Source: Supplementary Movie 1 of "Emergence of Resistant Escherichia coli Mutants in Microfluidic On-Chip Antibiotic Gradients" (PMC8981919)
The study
The authors grow motile, initially non-resistant E. coli (W3110 strain JEK1036) in a flow-free microfluidic device holding a linear gradient of ciprofloxacin, a bactericidal antibiotic that inhibits cell division. They follow the population for up to 72 h, then test and sequence recovered cells.

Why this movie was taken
It is an example recording of the population in a gradient. Cells carry GFP (green, induced with IPTG), so brightness reports where fluorescent bacteria are. The observation channel, 1.2 mm wide, runs vertically, starts evenly seeded (typically about 100,000 cells) and lies between two reservoirs across a porous membrane, overlapping each in a narrow region at its sides. Left reservoir: LB medium with 48 ng/ml ciprofloxacin (3× MIC; MIC is 16 ng/ml). Right: LB only. Single widefield fluorescence view, 30°C, one image per 10 min; printed clock 1.36 to 66.81 h. Scale bar 200 µm.

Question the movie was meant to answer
How does the distribution of bacteria across the channel change over time in this antibiotic gradient?

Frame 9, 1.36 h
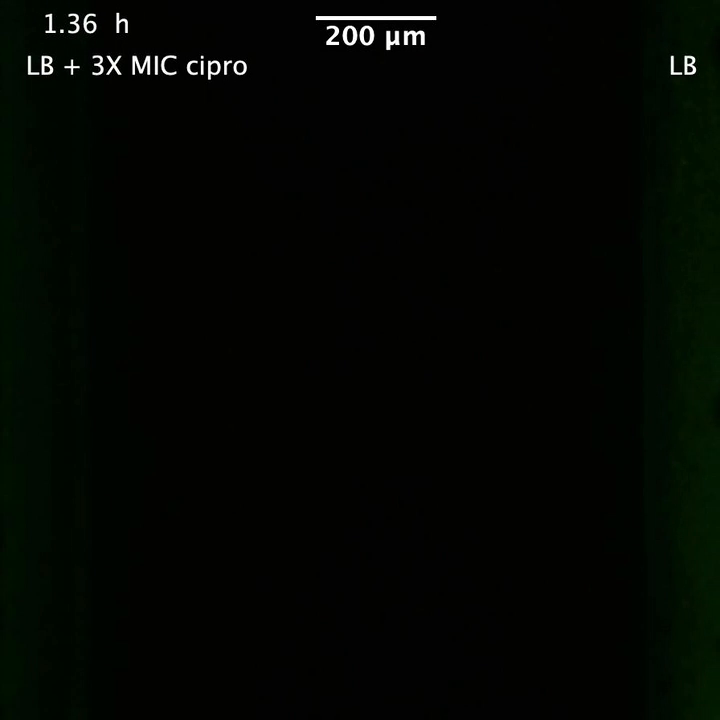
Motile E. coli share a flow-free channel fed by diffusion through a membrane from two reservoirs. Both supply LB nutrients, but only one supplies ciprofloxacin, so a cell's position largely sets its drug dose. A steady linear gradient would run from about 48 ng/ml beside the drug source to near zero beside plain LB, crossing the MIC about two thirds of the way across. From other work, ciprofloxacin traps DNA gyrase on cut DNA. The resulting breaks trigger the SOS response, whose inhibitor SulA blocks FtsZ ring assembly, so cells can elongate into filaments without dividing, and many die. Swimming and chemotaxis let cells change their exposure as they seek nutrients. The experiment asks where growth, death and movement place the population, and whether bacteria later occupy the drug-rich side.

At 1.36 h the population is still too sparse or too weakly fluorescent to map: the interior stays nearly black even when brightened, and no individual cells can be resolved. That does not mean it is empty, since the channel was seeded evenly and GFP may still be accumulating. Faint signal lines both edges, stronger on the LB side, about where the reservoirs overlap the channel, so LB autofluorescence probably contributes. Yet both bands have roughly doubled since the start, drug side included, which a fixed background would not do, so cells near both nutrient sources are probably growing or maturing GFP. This is not yet drug avoidance.

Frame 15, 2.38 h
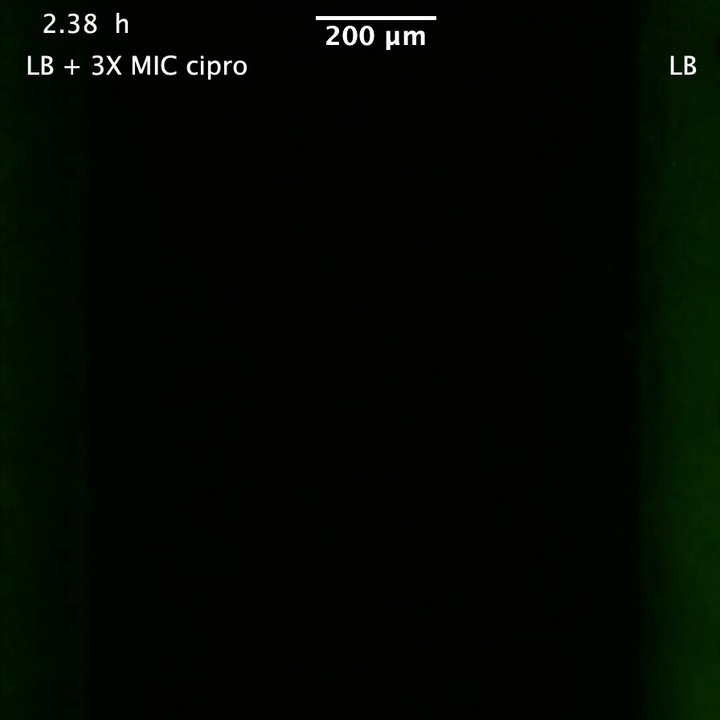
E. coli probably begin to build up on the drug-free side. Over this hour the GFP signal along the LB edge rises by about two thirds, most clearly after about 1.9 h, while the ciprofloxacin edge gains only about a quarter to a third. LB autofluorescence may still underlie both bands, but a fixed background cannot explain rises that differ between the sides and are also uneven along the channel's length. Patchy cell density would.

Three processes could produce it: division where ciprofloxacin is lowest and nutrients enter, chemotaxis toward that edge, or GFP maturing in cells already there. An hour allows perhaps one or two doublings in LB at 30°C, so growth is plausible, but without resolved cells the frames cannot separate these. The smaller rise beside the drug source suggests that cells there still make GFP, but more slowly. The interior is only marginally brighter, possibly glow from the edges, so there is no sign yet of a depleted centre or of killing on the drug side.

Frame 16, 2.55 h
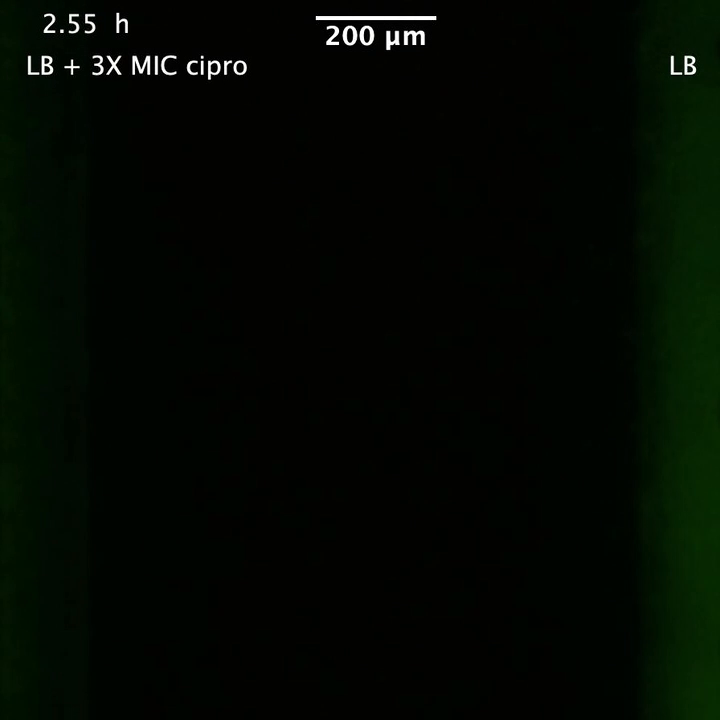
E. coli on the drug-free side probably continue their slow build-up, but this 10-minute step adds little. The GFP-channel signal along the LB edge is about 13% stronger and still somewhat stronger toward one end of the channel, while the ciprofloxacin edge gains only about 5% and the interior stays dark. At a doubling time of roughly 40 to 60 minutes, 10 minutes of division would add only about 10 to 20%, so the rise beside LB fits growth, though GFP maturation or a few arriving swimmers would look the same.

The band brightens without widening: its inner boundary stays in place. Freely swimming E. coli can typically spread over hundreds of micrometres in this time, so a fixed, fairly sharp boundary suggests either cells held near the nutrient source or signal confined to the reservoir overlap. LB background may still contribute, and nothing yet shows whether cells on the drug side are filamenting or dying.

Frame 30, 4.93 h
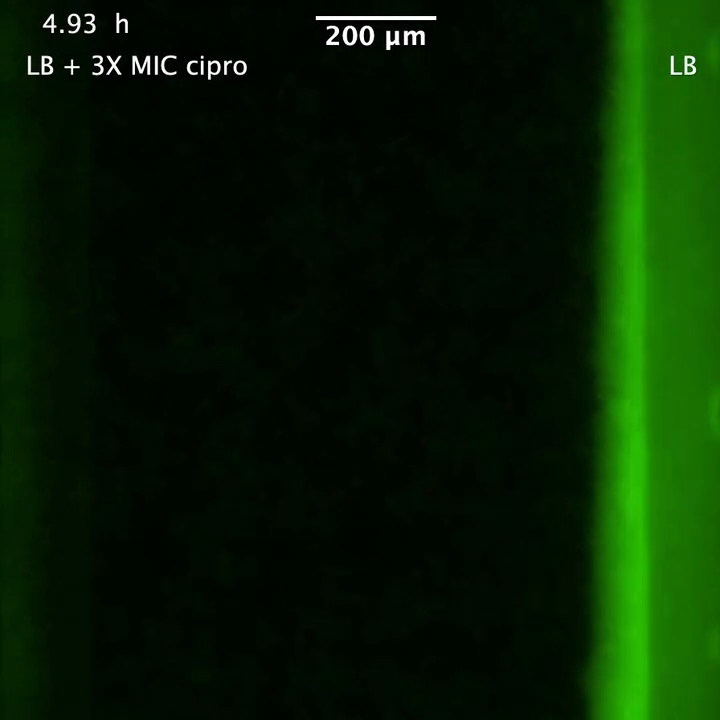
E. coli are now multiplying and gathering on the drug-free side, where they form a dense front that has begun to invade the channel. The GFP signal over the LB overlap rises between three- and fourfold in 2.4 h, about two doublings. In the strip just inside it the signal rises more than twentyfold, faster than division alone should allow at 30°C, so cells probably also move in from the overlap. From about 4.1 h the brightest band lies just inside the overlap, so LB background cannot explain it. The sharp step at the overlap is straight and stationary, so it probably reflects device geometry rather than cell preference.

The band's inner boundary, fixed at 2.55 h, now advances roughly 60 µm per hour. That is far slower than free swimming, suggesting growth plus chemotactic retention near nutrients. A steady linear gradient would put only about 4 ng/ml ciprofloxacin at this front, well below the MIC, so drug killing alone does not explain where it stops.

Elsewhere the seeded cells also make GFP: the drug edge roughly doubles, and the interior rises about fourfold into faint mottling that largely persists between images. Sparse, possibly filamenting cells fit this, but none are resolved.

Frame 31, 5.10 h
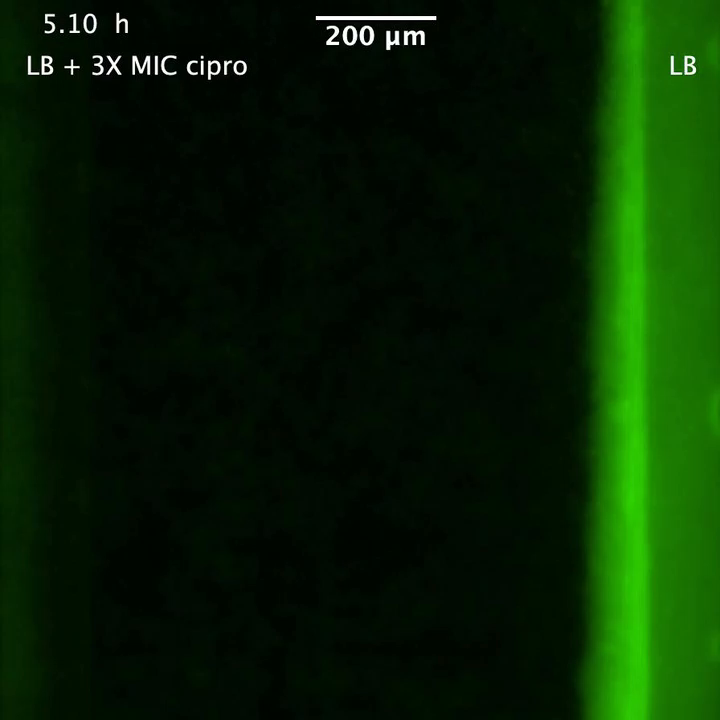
E. coli on the drug-free side keep multiplying, and their dense front moves a little farther into the channel. In 10 minutes the GFP peak beside the LB overlap brightens by roughly a tenth, about what one doubling per hour would add. The inner boundary advances about 10 µm along most of its length, in line with the earlier pace of roughly 60 µm per hour.

The front reaches farthest where the band is brightest, toward the same end of the channel that was ahead before. That match suggests local crowding helps drive the spread: dense cells probably deplete nutrients around themselves, while cells at the inner margin keep dividing or swim outward. The peak itself stays against the overlap, so most cells still seem to be held near the fresh LB.

The interior gains a further 5 to 10% and the drug edge about 3%. Each is small, but both continue the steady rise of the past hours, so the sparse cells there are probably still making GFP, most of them at doses above the MIC if the gradient is already established. Whether they divide or only elongate remains unresolved.

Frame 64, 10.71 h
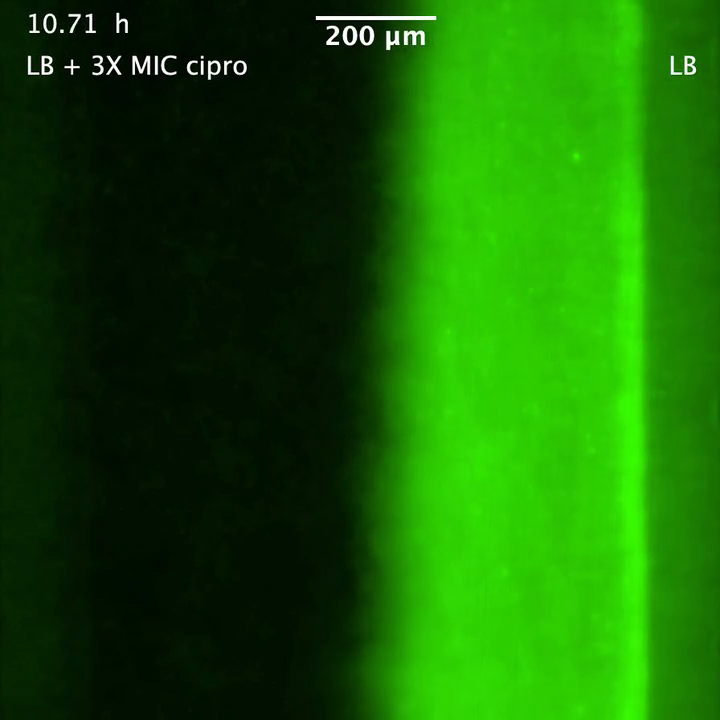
E. coli have turned the drug-free band into a dense population filling nearly half the channel. Their front advances about 340–370 µm in 5.6 h, over 60 µm per hour. In a linear gradient it would pass the 16 ng/ml MIC line near 9 h and ends near 22 ng/ml, about 1.4× MIC. The outer margin keeps its pace across that line, but the dense edge behind it begins to slow, from about 66 to 50–55 µm per hour, so the leading edge becomes more diffuse. Drug-slowed or filamenting cells could thin it, but none are resolved.

GFP behind the front soon levels off, suggesting crowding or nutrient limitation. The front probably follows unspent nutrients, so retention near the LB source no longer describes most cells. The whole front crosses the MIC line almost together, which argues against a single rare resistant clone.

Ahead of it, the sparse seeded cells behave differently. Their GFP rises until about 7–8 h, both in the interior and at the drug edge, then holds level. Division arrest, killing or lack of nutrients could stop them. That a dense population advances at doses where sparse cells stall suggests that density itself helps, through tolerance, shared drug uptake or long filaments.

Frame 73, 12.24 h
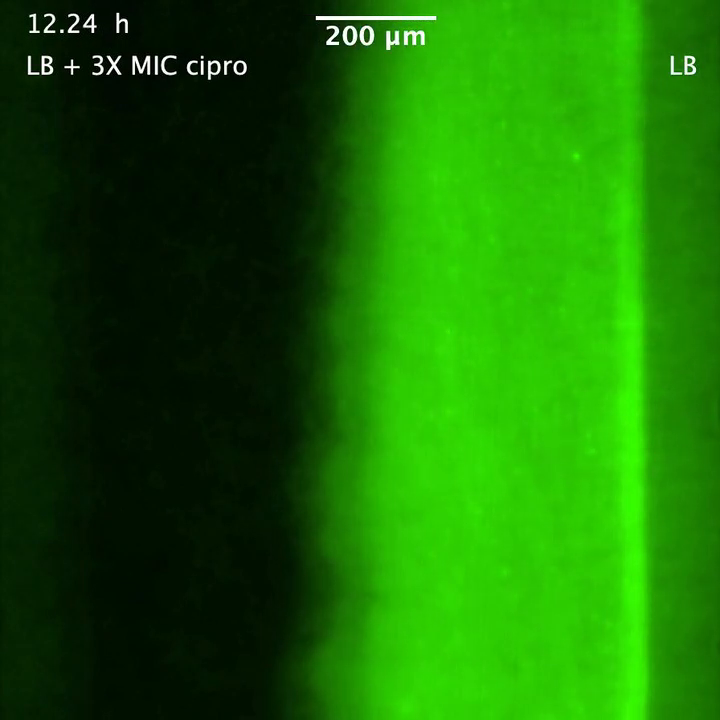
E. coli keep expanding into the drug half of the channel, but the dense population is slowing. The outer margin advances about 90 µm in 1.5 h, close to its earlier 60 µm per hour, while the dense edge behind it gains only about 65 µm, some 40–45 µm per hour against 66 before the MIC line. If the gradient is still linear, the leading region now spans roughly 23–28 ng/ml, about 1.6× MIC, so the rising dose is a plausible brake on filling-in, as is greater distance from the LB source.

The front's structure changes with this. A dimmer fringe widens ahead of the dense population to roughly 100 µm and, from about 11.6 h, develops rounded lobes with a notch between them, mainly toward the end that already led. The fringe cells are probably sparser, and division arrest with filamentous growth could explain that, but swimmers spreading ahead would look similar. The lobes suggest local clusters gaining ground; their breadth and the advance along the whole front do not require resistant mutants.

Behind the front, GFP stays nearly level, consistent with crowded, nutrient-limited cells. Farther toward the drug source, the sparse cells still show no growth.

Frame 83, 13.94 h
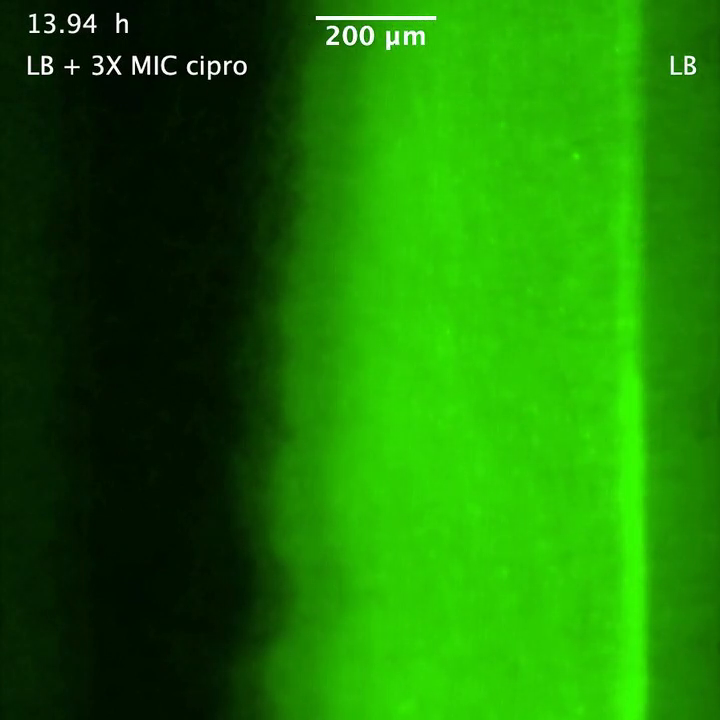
E. coli push on into supra-MIC ciprofloxacin, with division-arrested cells probably contributing more of the new ground. The outer margin advances about 85 µm in 1.7 h, roughly 50 µm per hour, so it now slows as well, from about 66 around the MIC line and 60 in the last interval. If the gradient is still linear, it sits near 31–33 ng/ml, about 2× MIC.

The dim fringe becomes a shelf of intermediate GFP, roughly 100 µm wide, along the whole front, with a fainter haze ahead. The dense region behind it advances more slowly, at 30–40 µm per hour, so cells reach new territory faster than they fill it. SOS-arrested filaments still gaining mass could do this, as could nutrient limits.

The lobes and notch move forward without shifting much along the channel. Freely mixing swimmers would blur them, which weakens the swimmer explanation and favours local growth with limited movement. Such front-wide progress still fits tolerance better than one resistant lineage.

Along the LB edge, the bright strip fades slightly toward the lagging end, so cells there may be dispersing or losing GFP.

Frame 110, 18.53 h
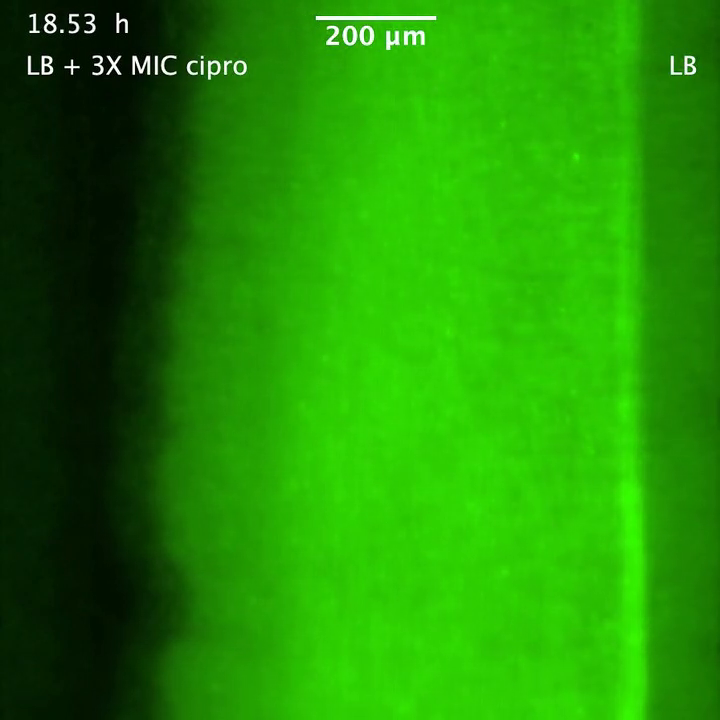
E. coli now hold most of the channel, but their advance keeps slowing as the drug dose rises. The outer margin gains about 175 µm in 4.6 h, falling from about 43 to 35 µm per hour within this interval, against 60–70 before 12 h. If the gradient is still linear, it has reached about 40–42 ng/ml, some 2.5× MIC. Nutrients should become richer toward the drug-side reservoir, so ciprofloxacin is a plausible brake, though the growing distance from the dense population could also slow it.

The dense region behind gains only about 20 µm per hour, so the intermediate-GFP shelf roughly doubles to over 200 µm wide. Cells thus keep colonizing faster than they fill in, as expected if many are arrested filaments, though none are resolved. Stable GFP can also outlast division or viability, so this signal marks occupancy, not health.

The main lobe and notch persist as the margin advances together, still favouring local growth and widespread tolerance over one resistant clone. Along the LB edge, the bright strip fades along its whole length and stays brightest toward the leading end.

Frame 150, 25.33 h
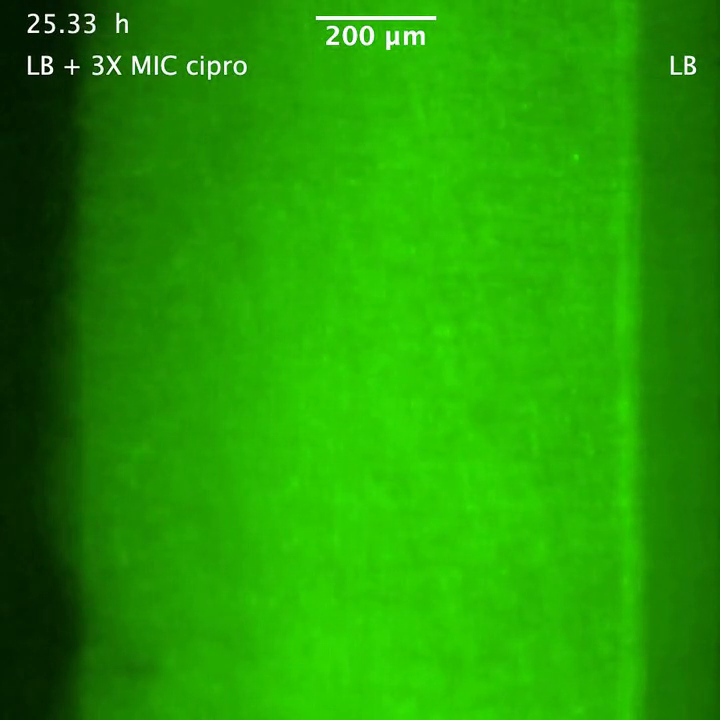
E. coli have now spread across the whole visible channel interior and begun to enter the overlap with the ciprofloxacin reservoir. The leading lobes gain about 30 µm per hour, reach the overlap edge near 22 h and continue past it, while the lagging stretches and the notch catch up. An almost straight step remains along that edge by 25.3 h. It mirrors the step on the LB side, so it probably reflects device geometry rather than a lethal dose, and the faint, curved signal beyond it, up to about 50–60 µm deep, marks cells already inside.

If the gradient is still linear, these cells face roughly 42–48 ng/ml, close to 3× MIC. The margin has slowed throughout, from 60–70 to about 30 µm per hour before the overlap and less beyond. Rising drug could be progressively braking it, but dimmer signal in the overlap hides its true position.

The drug-side population remains dimmer, and its border with the dense region creeps forward and blurs. Division-arrested filaments still fit, but none are resolved. Beside plain LB the bright strip keeps fading, and the broader cell layer next to it now dims by about 7% while mid-channel holds, so cells there are losing GFP, thinning out or moving away.

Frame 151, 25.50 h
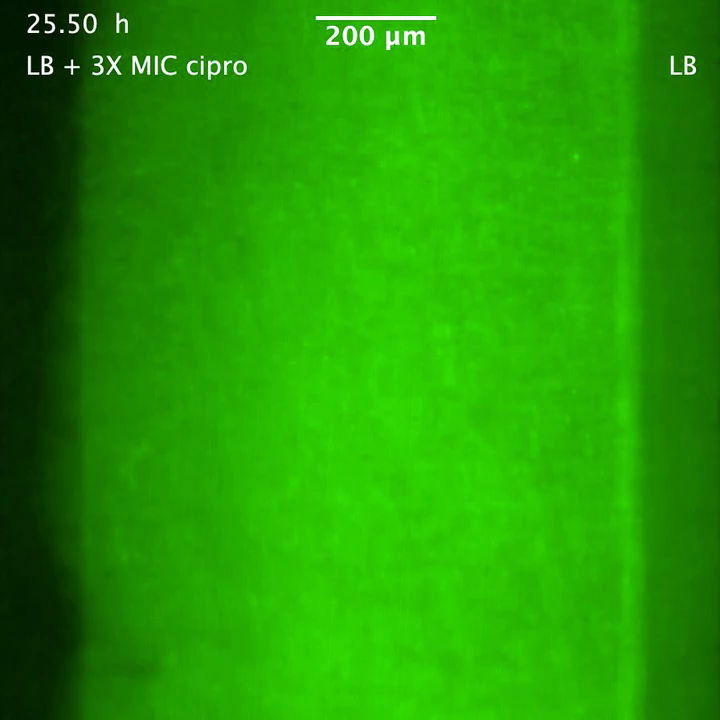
E. coli appear to keep creeping into the overlap with the ciprofloxacin reservoir, where the dose should be close to the full 48 ng/ml. In these 10 minutes the faint GFP haze beyond the straight step becomes a few percent stronger, although the interior flickers slightly dimmer, while the step itself stays fixed. GFP is dimmer in this zone, as on the LB side, either because the device weakens the signal or because fewer cells are there.

The change is small, so some of the haze could be glow from the brighter cells next to it. But the haze is curved and patchy along the channel, which suggests cells advancing locally. The drug-side interior does not brighten measurably and the rest is unchanged, so filling-in remains slow and the fraction of dividing, filamenting or dead cells is still unknown.

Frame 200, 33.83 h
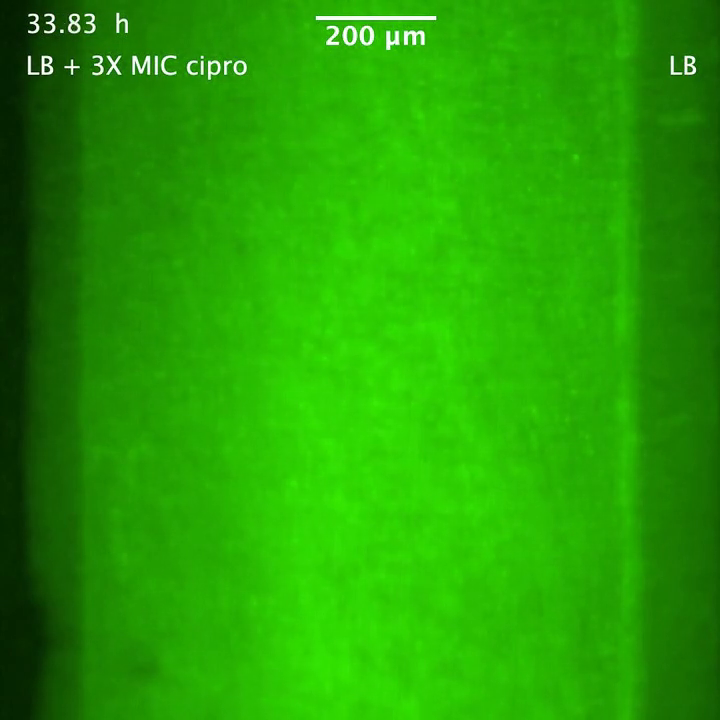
E. coli have now colonized nearly all of the visible overlap with the ciprofloxacin reservoir, so the population probably spans the whole gradient, up to about 3× MIC. The GFP haze thickens into a continuous band about 95–100 µm wide along most of its length, which rules out glow from neighbouring cells as its main source. Its outer edge slows steadily, from roughly 10 µm per hour near 26 h to 2–3 µm per hour along the leading stretches by 33.8 h, and becomes nearly straight. Full-strength drug, crowding or an approaching channel wall could each slow it. One stretch stays about 30 µm behind, in line with the notch seen earlier in the advancing front.

GFP drops across the overlap boundary by a similar fraction on both sides, so device geometry probably causes much of this dimming. The drug-side interior brightens by about 7%. The layer near plain LB dims by another 3% while mid-channel gains as much, so the GFP maximum now stands out mid-channel.

Cells probably kept making biomass near full dose, perhaps as tolerant, division-arrested filaments. No resistant sector stands out, but resistance, viability and cell form remain unresolved.

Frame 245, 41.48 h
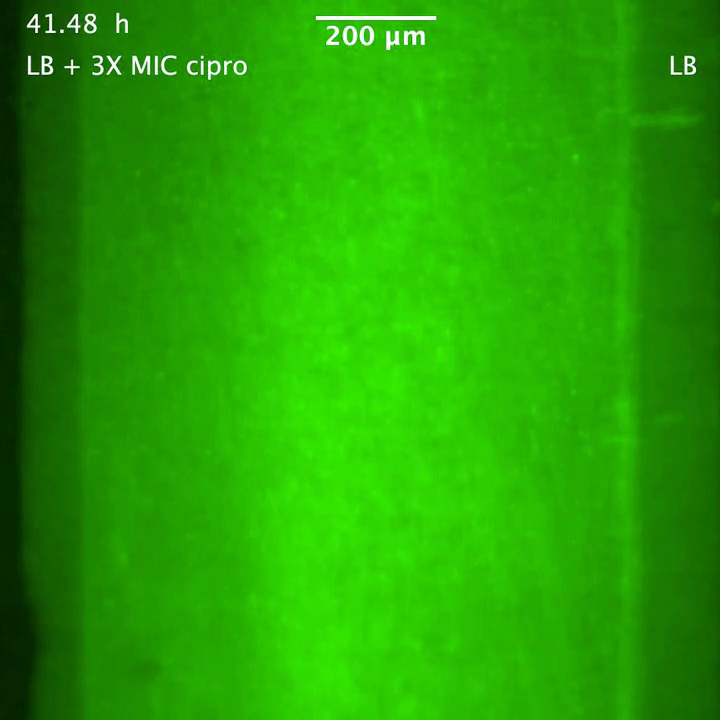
E. coli now mostly hold their ground, apart from a very slow advance next to the ciprofloxacin reservoir. The outer edge of the GFP signal in that overlap moves about 5–15 µm in 7.7 h, most where it lagged, while the inner step stays fixed. At 1–2 µm per hour and still slowing, against 30–70 during the invasion, crowding, scarce nutrients or the drug could be limiting growth.

The brightest GFP remains mid-channel, at roughly 1–2× MIC if the gradient is still linear, and stands out slightly more, partly because cells on both sides of it dim by 1–2%. Arrested filaments that no longer dilute stable GFP could explain the maximum, as could denser packing. The drug-side interior no longer fills in, so occupancy there probably comes with little net growth.

On the LB side, thin streaks brighten and lengthen at and across the overlap boundary. The longest, over 100 µm, first appears inside the overlap, and its inner end advances about 50 µm to cross into the channel. They may be cell clusters or filament bundles attached to a surface, but their composition is unresolved. No resistant sector is visible.

